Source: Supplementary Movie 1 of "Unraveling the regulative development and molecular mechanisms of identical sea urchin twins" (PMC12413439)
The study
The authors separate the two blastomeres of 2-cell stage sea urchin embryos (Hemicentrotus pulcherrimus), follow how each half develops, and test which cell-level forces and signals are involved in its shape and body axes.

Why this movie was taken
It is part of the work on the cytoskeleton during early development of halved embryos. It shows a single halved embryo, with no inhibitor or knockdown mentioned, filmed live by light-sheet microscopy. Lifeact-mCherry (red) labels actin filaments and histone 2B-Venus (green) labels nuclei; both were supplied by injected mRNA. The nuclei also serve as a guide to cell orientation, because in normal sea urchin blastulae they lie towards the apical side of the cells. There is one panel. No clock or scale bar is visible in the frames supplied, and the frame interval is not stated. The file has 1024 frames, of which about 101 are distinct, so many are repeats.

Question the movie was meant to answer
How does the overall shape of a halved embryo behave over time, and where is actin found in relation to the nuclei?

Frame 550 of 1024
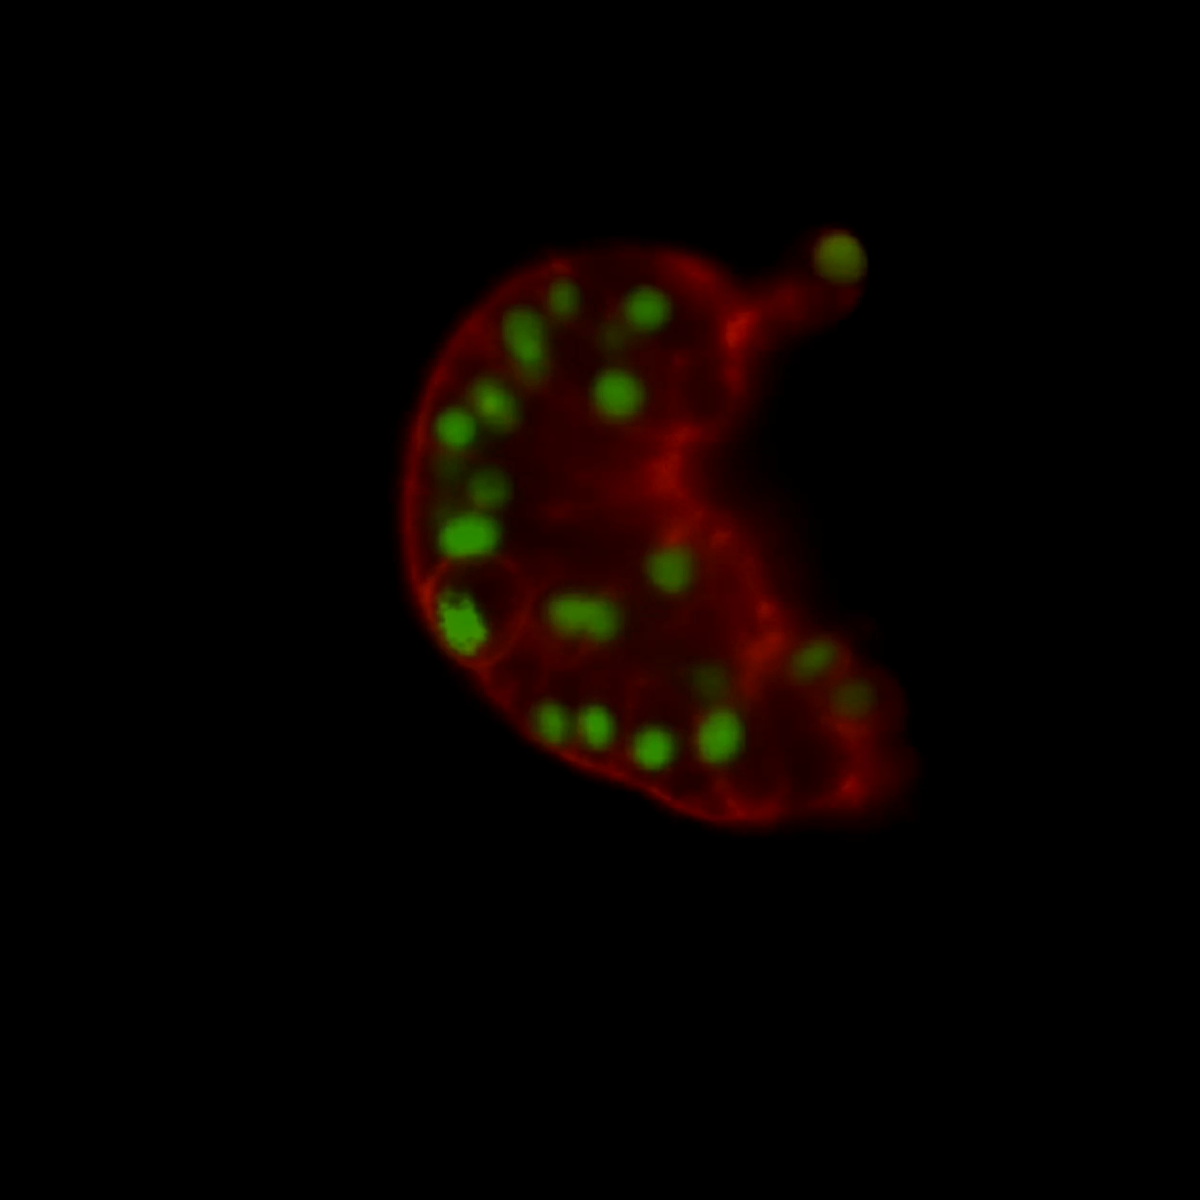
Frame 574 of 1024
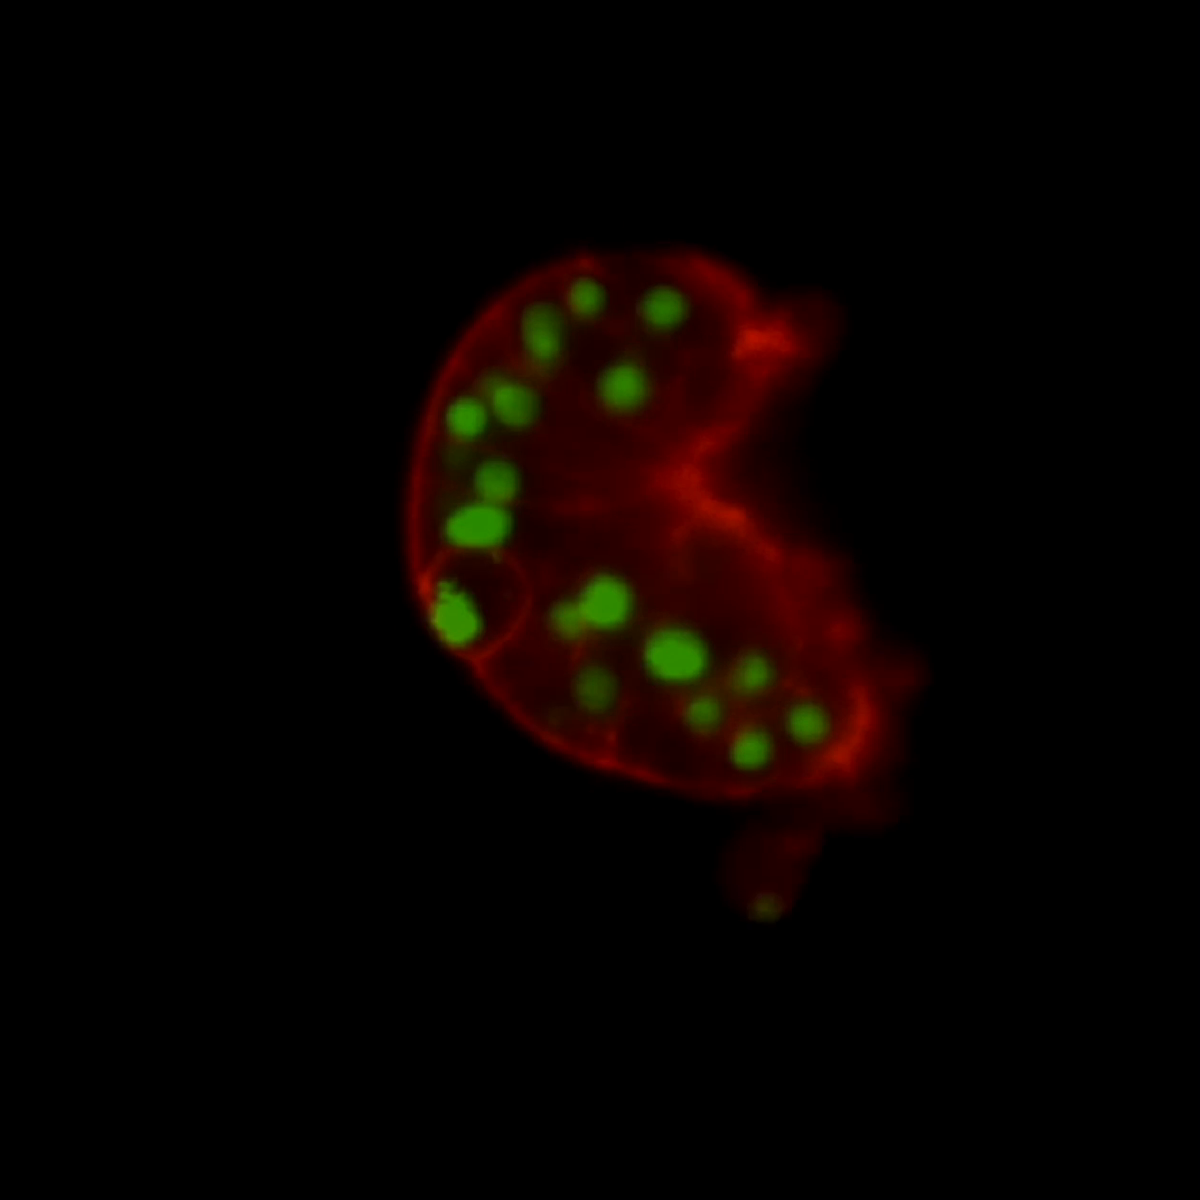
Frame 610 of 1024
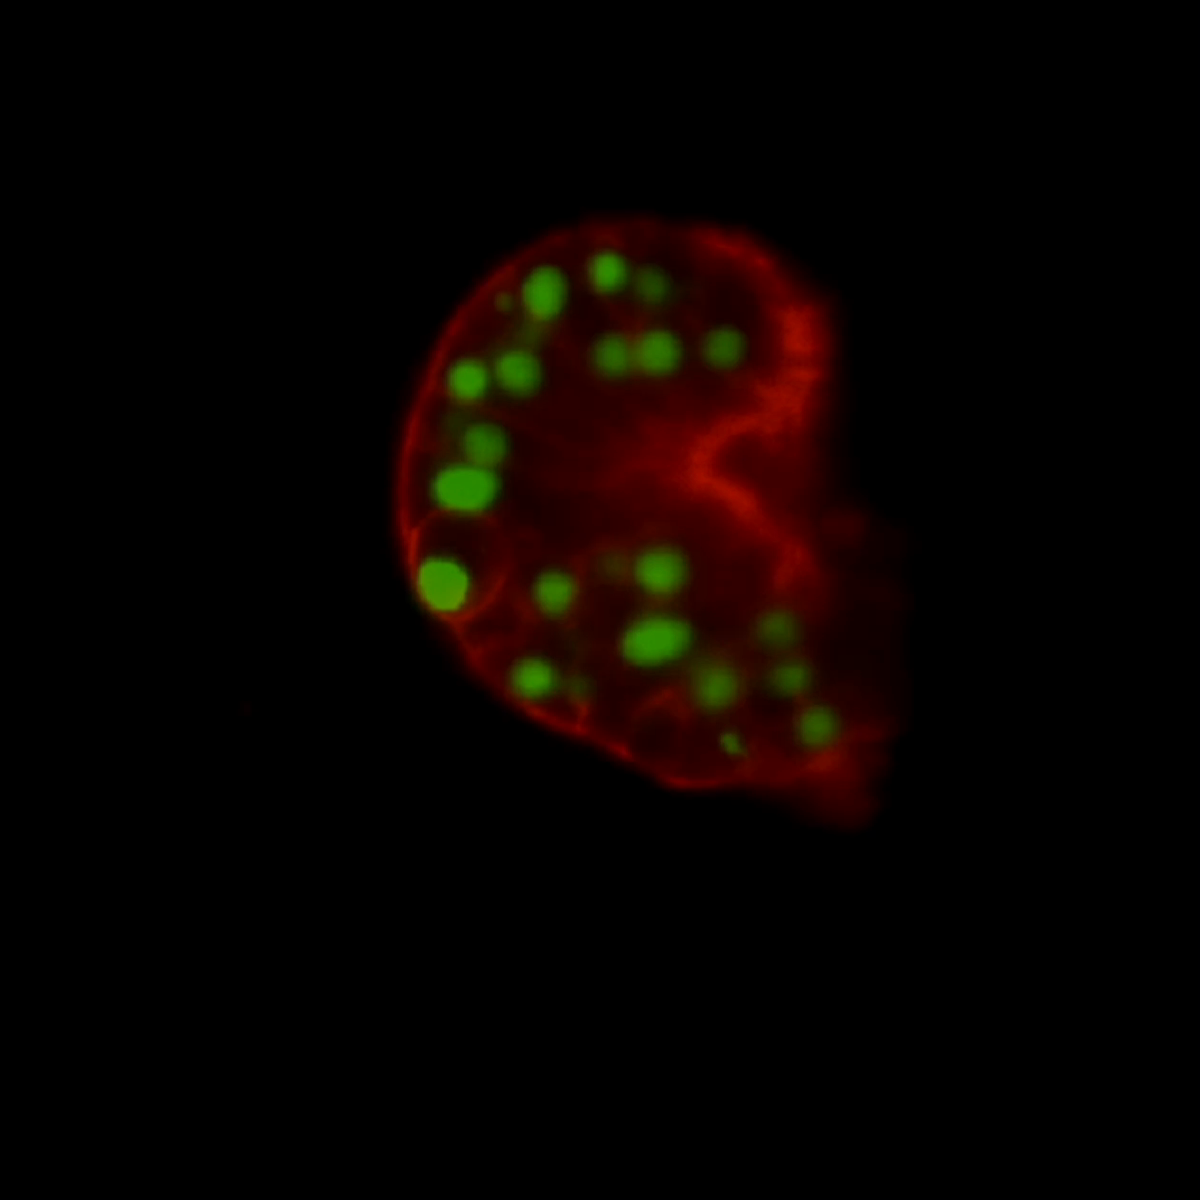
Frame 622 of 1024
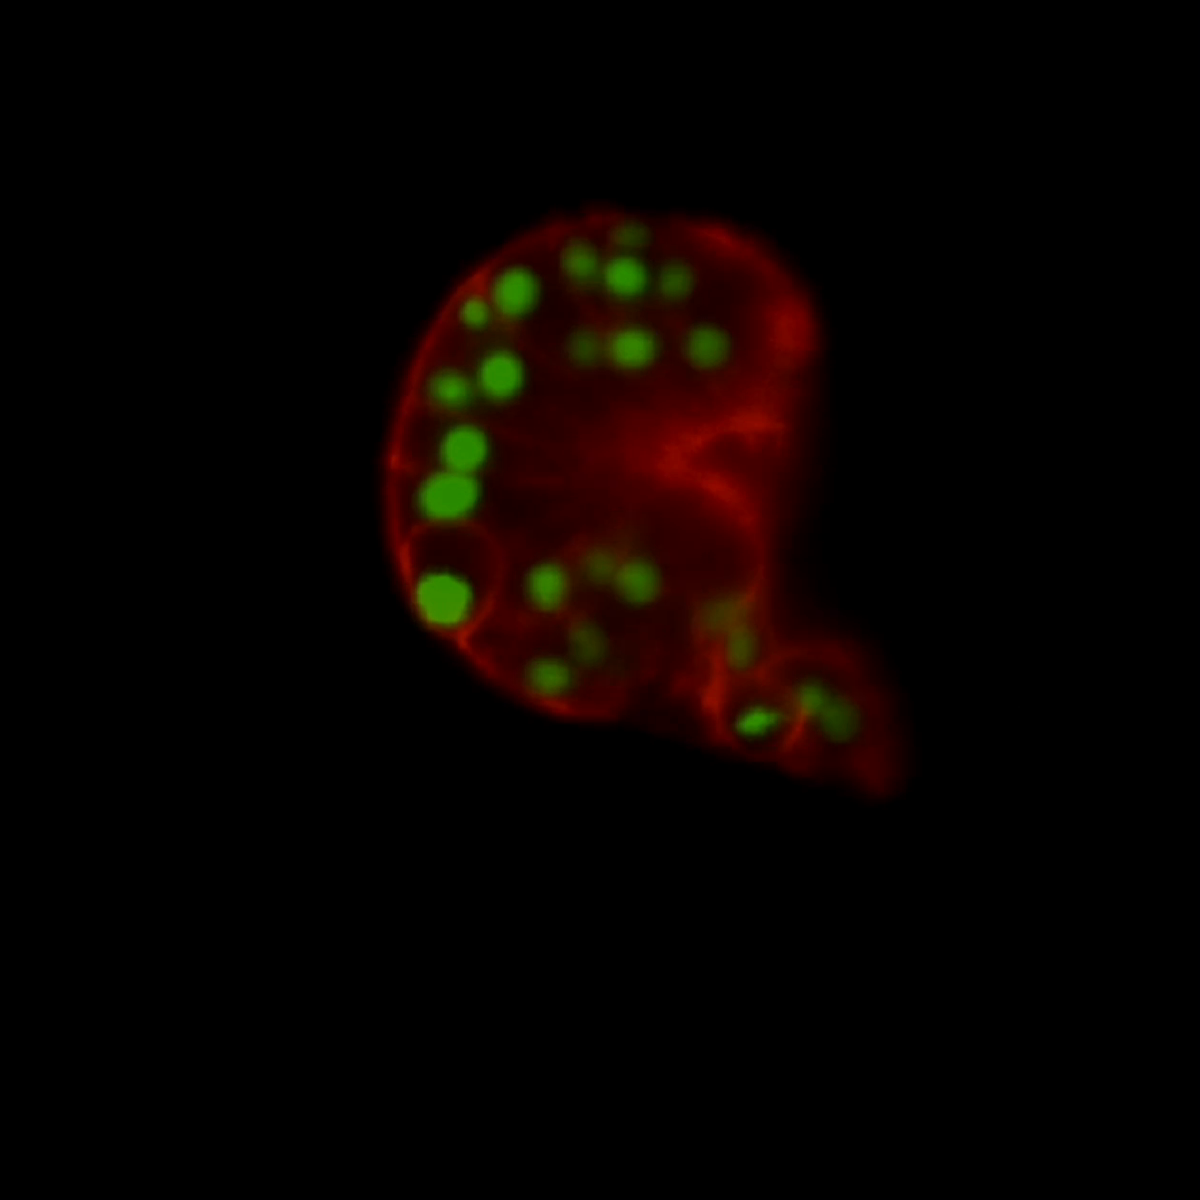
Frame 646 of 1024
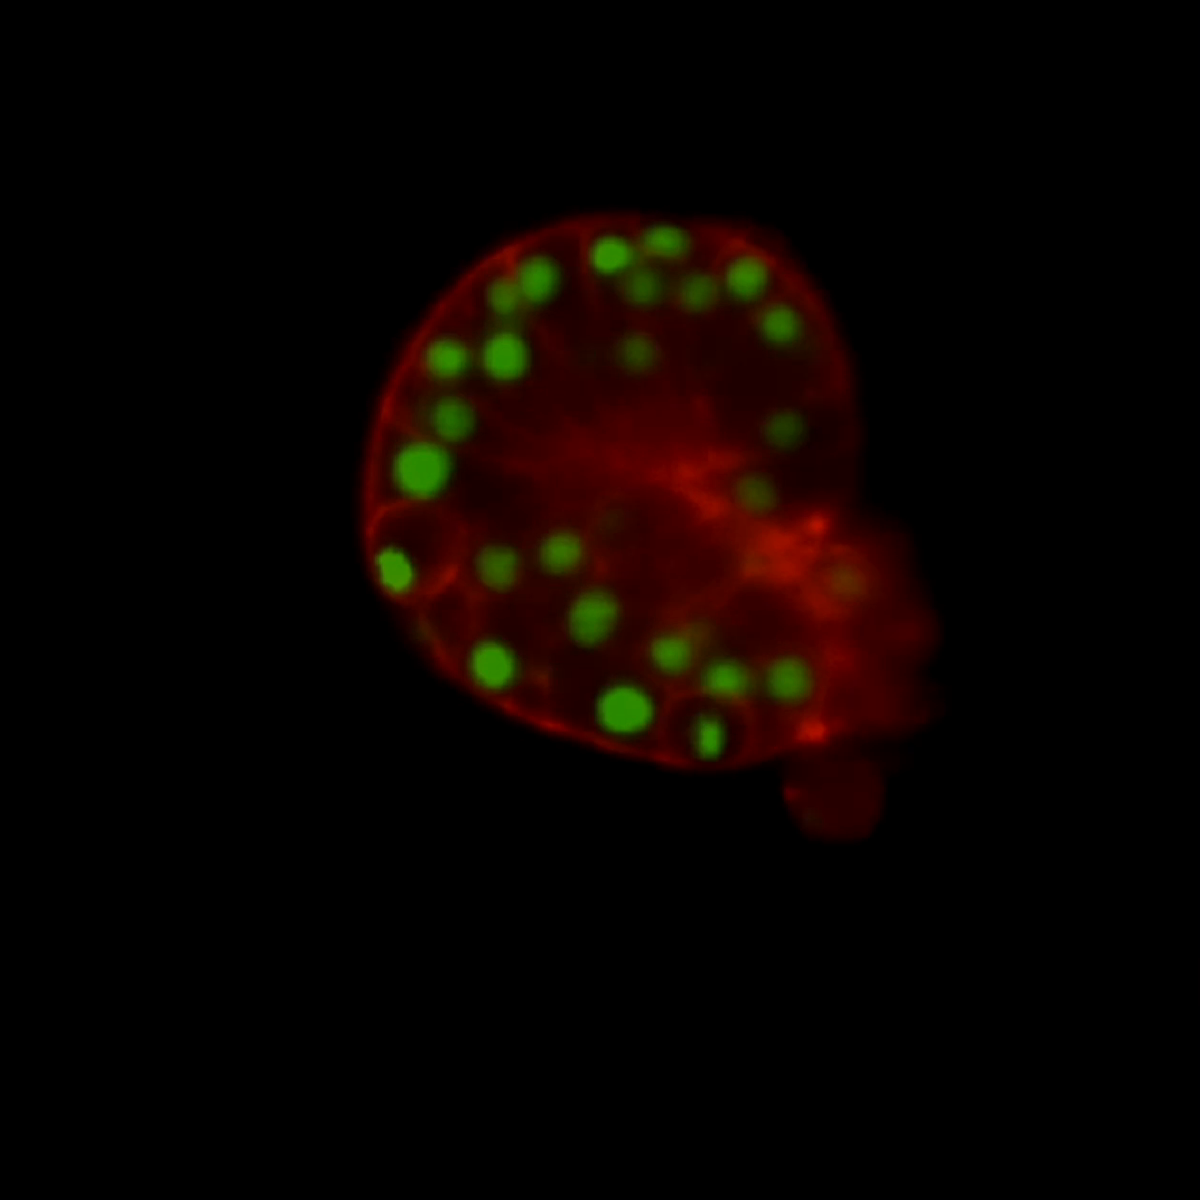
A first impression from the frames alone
Notch actin is internalised as a star-shaped focus, like an inverted rosette, and then appears as two foci. Seen: faint strands fan from the V apex toward convex nuclei. The V collapses to an internal streak (641-646). After the blank gap there is a streak, then a star-shaped focus plus a second patch (692-709), whose relative strength swaps by 721-733. Inference: basal ends of wedge-shaped cells converge on a central seam, giving a rosette with basal rather than apical surfaces at its centre. The two foci could be the ends of one seam or two sites where a cavity will open. The background does not describe such an intermediate.

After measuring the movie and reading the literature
Actin-rich inner cell ends gather, then look split
As a half sea urchin embryo rounds up from a cup into a ball, the actin-rich inner ends of its cells gather at the centre, which the authors already show and draw; in this one embryo the central actin then briefly looks like two main spots in the imaged plane.

When a half sea urchin embryo folds from a sheet into a cup and then a ball, the side that ends up inside is the basal side of its cells. The first reader saw actin at the bottom of the cup's notch taken inside, form a star, and become two spots.

What cannot be tested comes first. There is one embryo, one optical plane and no membrane or basal label. A blank falls at closure, and nuclei match poorly across it (0.44), so notch actin and central actin are not followed as one object.

The early part holds moderately. Notch or core actin is 2.4-3.1 times the interior median at 551-697. Strands run toward the outer nuclei; their direction points at the focus better than 95% of random centres in 4 of 7 frames from 563 to 671, and in none of 6 later frames. In every frame some random centre did better, and the tests are uncorrected. The later star is therefore a visual impression.

The two spots are real brightness peaks. They are the two brightest in the core in 4 of 4 frames from 697 to 733, but never the only peaks, and after 745 there are 7-10. The dip between the pair I chose is deep in 12 of 12 frames to 831, yet that pair was selected by me. The reported brightness swap goes back and forth.

Why two? Turning of the embryo through the plane is favoured by poor nuclear matches at 709-733 (0.52) and by nuclei entering the core. Against it, the split begins at 685-697, when the match is good (0.83) and there is no rotation. I give a beaded seam seen in changing section 45%, a true separation 30%, and unrelated cells 25%.

The main interpretation is already in print. The paper says the tips of cone-shaped cells converge at the sphere's centre, reports basal actin, shows central membrane and Lifeact signal (Fig. 2f,j) and draws it (Fig. 4b). The reply to referees shows the closing notch with bright actin and rejects inside-out blastulae. Nuclei near the rim at 671-721 agree. In uninjured controls, Lifeact is mainly apical.

Movie 2 (0 of 1) lacks an actin label and starts too late. The nearest outside paper, on the mouse epiblast, has the opposite polarity.

What is left is a short two-spot appearance in one embryo, cause unknown. A z-stack with a membrane label followed until the cavity opens would decide it.

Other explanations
1. Real separation of the seam into two poles before a cavity opens: about 30%. For: split starts in a quiet step. Against: no cavity is seen; the trough stays near background (0.82-1.2 times), not dark; after 733 many peaks appear.
2. Foci are partly unrelated internal cells or cells taken in at closure: about 25%. For: 7-10 core peaks and 7-13 core nuclei after 745, no fan at focus B (34-44%). Against: at 671-709 both lie in one streak.
3. Apical (inside-out) rosette instead of basal: under 5%. Median nuclear depth is 0.20-0.23R at 671-721; authors say they never saw inside-out blastulae. The later rise to 0.35R goes the other way but fits a changed plane.
4. Bleed-through or saturation to 733: under 3%.

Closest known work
Nearest: PMC12413439 (opened), the source: same embryo and stage, basal actin, convergence and model. Left as new: only the short two-spot appearance in one embryo.
PMC12756454 (opened): green sea urchin half embryos form open cups that close; no actin in the passages read.
PMC3991392 (opened): mouse epiblast rosette, APICAL ends central.
PMC11112164 (opened): sea star epithelium closes around a blastocoel; no such rosette in the passages read.
PMC9325501 (opened): F-actin polarity in H. pulcherrimus gastrulae; later stage.
PMC7062744 (abstract only): zebrafish rosette before a lumen.

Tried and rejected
Withdrawn from my first version: that the streak lengthens from 56 to 125 px (three peaks over about 116 px at 671), and that two foci are clear to 831 (many peaks after 745). Rejected: bleed-through and saturation to 733; a single brightness swap. Not settled: turning versus real split; nuclear match supports turning at 709-733 but not at 685-697. A first script gave no output and was rerun (then 31, 32). Searches found no closer paper.

